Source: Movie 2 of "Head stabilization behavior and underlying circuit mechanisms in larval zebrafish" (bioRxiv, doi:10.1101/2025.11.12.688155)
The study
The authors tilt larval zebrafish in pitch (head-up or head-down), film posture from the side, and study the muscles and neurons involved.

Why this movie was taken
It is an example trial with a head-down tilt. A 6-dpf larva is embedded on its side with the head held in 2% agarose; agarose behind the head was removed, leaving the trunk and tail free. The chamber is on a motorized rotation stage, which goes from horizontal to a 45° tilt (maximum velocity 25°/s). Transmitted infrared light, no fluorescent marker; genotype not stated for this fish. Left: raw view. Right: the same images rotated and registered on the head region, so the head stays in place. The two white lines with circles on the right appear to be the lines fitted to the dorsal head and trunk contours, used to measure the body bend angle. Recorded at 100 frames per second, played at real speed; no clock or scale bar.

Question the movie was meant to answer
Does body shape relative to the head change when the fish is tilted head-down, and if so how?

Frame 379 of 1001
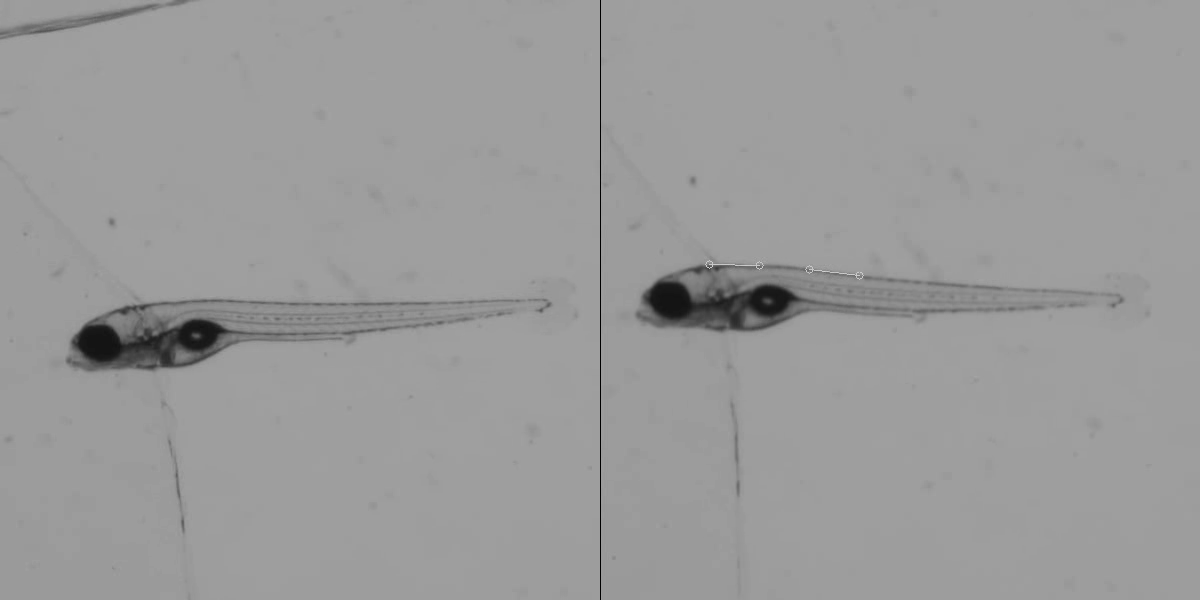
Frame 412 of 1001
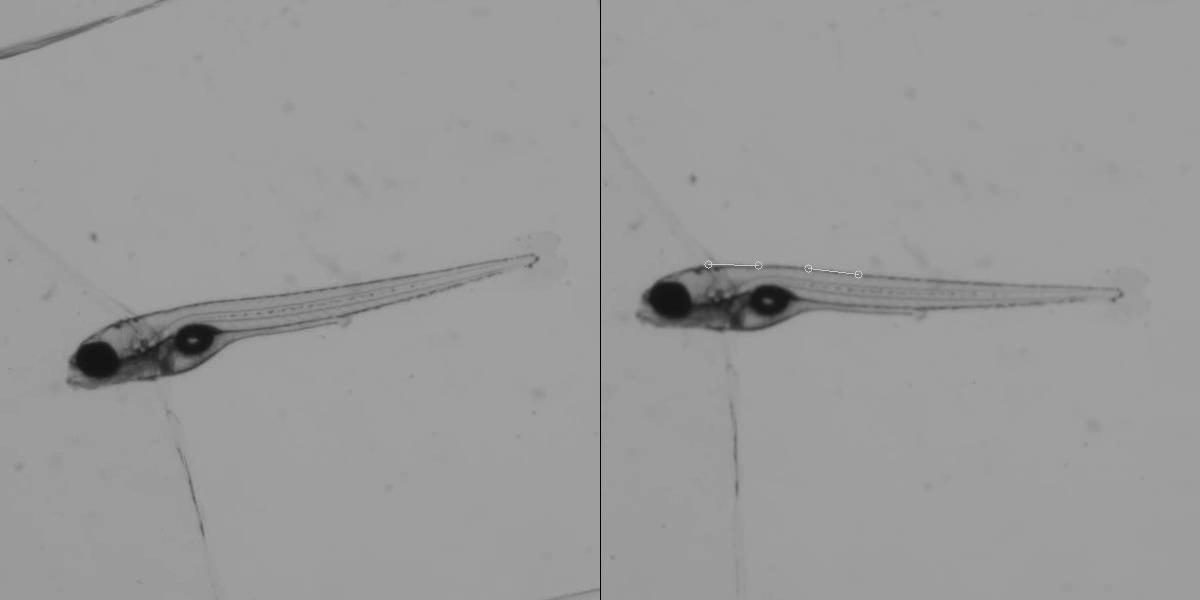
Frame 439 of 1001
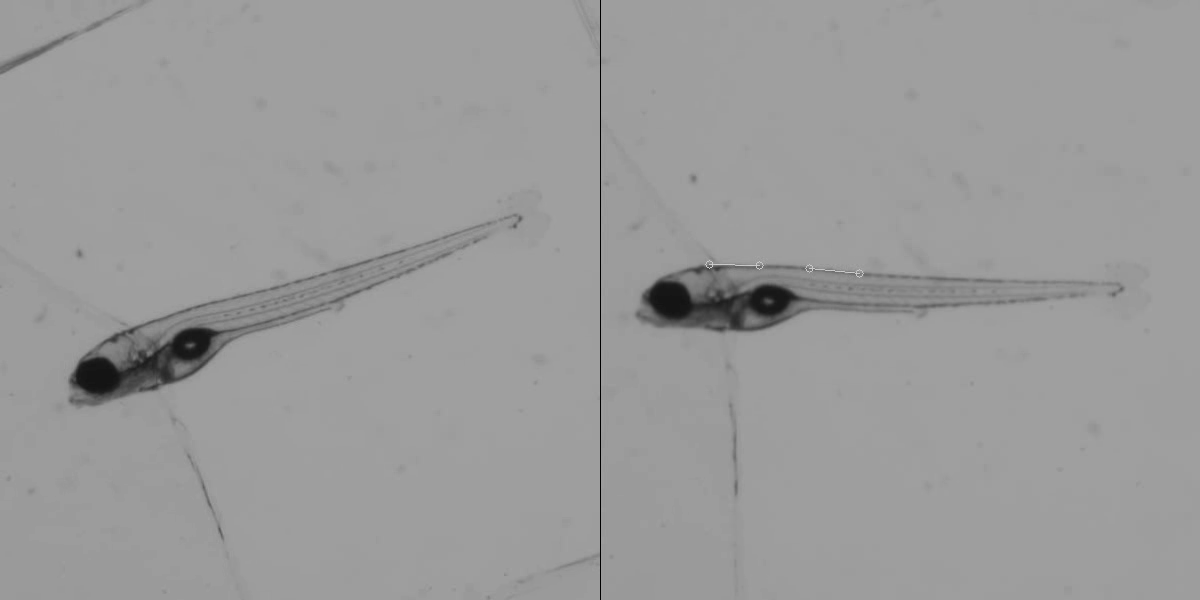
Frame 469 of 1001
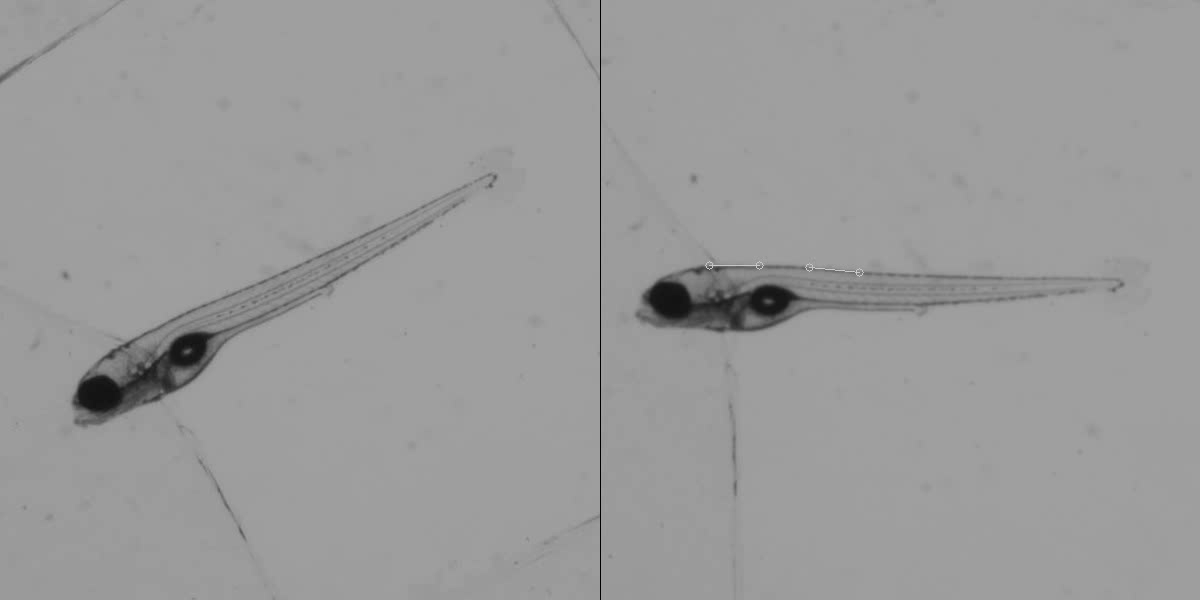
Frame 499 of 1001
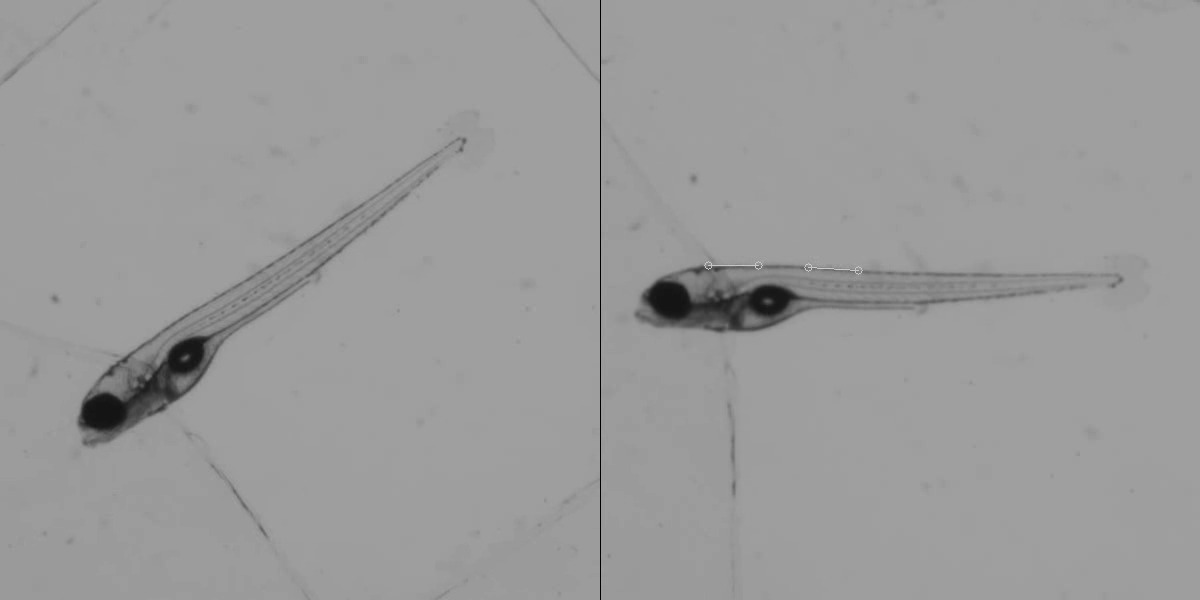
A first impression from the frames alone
The eye may counter-rotate in its socket during the tilt, giving an unused vestibular readout in the same fish. The notes follow only the trunk. In the raw close-ups, the slightly oval eye outline is longest roughly along the horizontal head at rest. With the head 45° nose-down, its long axis still seems closer to horizontal than to the steeply tilted head axis, so the eye may have turned relative to the head. From established work, pitch tilt in larval zebrafish drives torsional eye counter-rotation through the utricle. If it holds here, the trial contains its own evidence that the utricle was signalling while the trunk bent. It would also show whether the eye leads the trunk and whether the eye signal fades during the hold as the bend does. Confidence is modest: the eye is nearly black and only mildly oval, and its axis was judged by eye from contact sheets.

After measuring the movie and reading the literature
Eye outline shifts slightly; nose-down case unproven
When this larval zebrafish is tipped 45° nose-down its eye outline shifts by only 2–4°, little more than in an untilted fish that bends its body, while the paired nose-up movie shows a clear 11–18° turn against the tilt that fits a long-known balance reflex of the eyes.

A fish tipped nose-down normally turns its eyes back in their sockets to steady its view. The first reader suspected this in Movie 2. In the nose-down trial itself I cannot establish it; in the paired nose-up trial the turn is clear.

The matched control came out against the claim. In Movie 3 the fish is never tilted, only made to bend its body by light, yet the same fit gives a 2-2.5° change of eye against head. Movie 2 gives 1.6-4.3°, depending on fit and time. In 3 of 3 movies the sign follows the direction of body bend, so in Movie 2 reflex and bend-related distortion cannot be separated. The control is imperfect: the light might move the eyes too.

What the reader saw was mostly something else. The eye outline is an oval whose long axis already slopes 26° to the head at rest. Tilting the head 45° with no eye movement would leave that axis 19° from horizontal; it measures 15°.

Other measurements also weaken Movie 2. The outline is two eyes overlapped, its front moves more than its rear, and a third-of-a-pixel dorsal shift removes more mismatch than rotation does. On the other side, rotating a still frame by 45° does not create the change, and known eye rotations are recovered within about 1°.

Movie 1, nose-up, is different: 11-18° against the head, with the four-lobed difference image of a turning oval, 5-9 times the control. Even there, sectors disagree (6-24°). Both tilt movies look like one fish, so the count is a clear turn in 1 of 2 tilt movies, from one animal.

The likely cause in Movie 1 is the pitch-evoked vestibulo-ocular reflex. That is inference: no ablated, utricle-less or paralysed fish was filmed for us, and passive sag is not excluded. The dark setting argues against a visual cause. The proposed uses, whether eye leads trunk and whether both fade together, fail because methods disagree.

The paper never measures eye angle; its tilt figures, controls included, plot body bend, and the text only cites the reflex. The reflex is established: torsional responses to pitch steps in the dark (PMC5700419), loss without anterior otoliths (PMC2941499), shared tangential neurons (PMC10006170).

What remains is a hint: a much larger eye turn nose-up than nose-down, with near-equal turning of the swim-bladder region, 5.0° and 5.6°. It needs more fish, the original recordings and TAN-ablated controls.

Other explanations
1. Tissue or outline change coupled to body flexion, or an error in the head reference it causes. For: Movie 3 shows 2-2.5° without tilt, sign follows flexion in 3 of 3 movies. Against: too small for Movie 1. About 40% as main cause in Movie 2, 5% in Movie 1. Caveat: Movie 3's own change could be a real eye movement caused by the light or by stimulating neurons near the oculomotor nucleus, so it is an imperfect control.
2. Changed overlap of the two eyes (head roll or yaw, vertical or convergent movement). For: sector disagreement, 0.35 px dorsal shift. Against: four-lobed pattern in Movie 1. About 20% in Movie 2, 10% in Movie 1 (may combine with 1).
3. Passive sag of the eye under gravity. Reverses sign and holds steadily, as seen; the strong up/down inequality argues against it but does not exclude it. About 10%.
4. Image rotation, interpolation, compression: a check controls argue against. Under 5%.
5. Resting 26° obliquity misread as rotation: explains most of what the first reader saw.

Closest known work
PMC5700419 (Schoppik 2017; passages opened) is nearest: torsional eye rotation to step pitch tilts in the dark in larval zebrafish; central vestibular neurons needed for both directions, projecting preferentially to eyes-down motoneurons (nose-up response). Same: reflex, stimulus, sign. Differs: one freed eye at 6 µm/pixel, no trunk measured; no behavioural up/down ratio found in the passages read.
PMC2941499 (Mo 2010; passages opened): larval eye responses to ±45° rotation, infrared, lost without anterior otoliths; differs in sinusoidal stimulus and eye-ratio readout.
PMC10006170 (Sugioka 2023; passages opened): TAN neurons serve vestibulo-ocular and vestibulo-spinal reflexes; differs in roll and body bend.
PMC13091498 (passages opened): vertical VOR; differs in axis and age.
PMC10151581 (review; passages opened): tangential nucleus VOR pathway.
PMC3647252 (Bianco 2012): tried, not available.
Left as new: only that eye and trunk can be read in the same frames, with an unproven up/down inequality of the eye.

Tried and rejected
Eye leading the trunk: Movie 2 10%-to-50% crossing frames overlap (eye 377-399 to 463-469; trunk 397 to 449) and depend on method; no lead claimed. Fading in the hold: Movie 2 eye falls to 0.66-0.79 of plateau by patch fits, about 0.9 by ellipse, bladder proxy to about 0.68; not robust. My trunk-slope measure was badly scaled (under 1°) and used for timing only. Interior lens landmark: eye interior flat at grey 19-24. Higher thresholds merge eye with neighbouring tissue. Withdrawn from the first version: that Movie 3 shows no comparable change; the matched fit shows 2-2.5°.

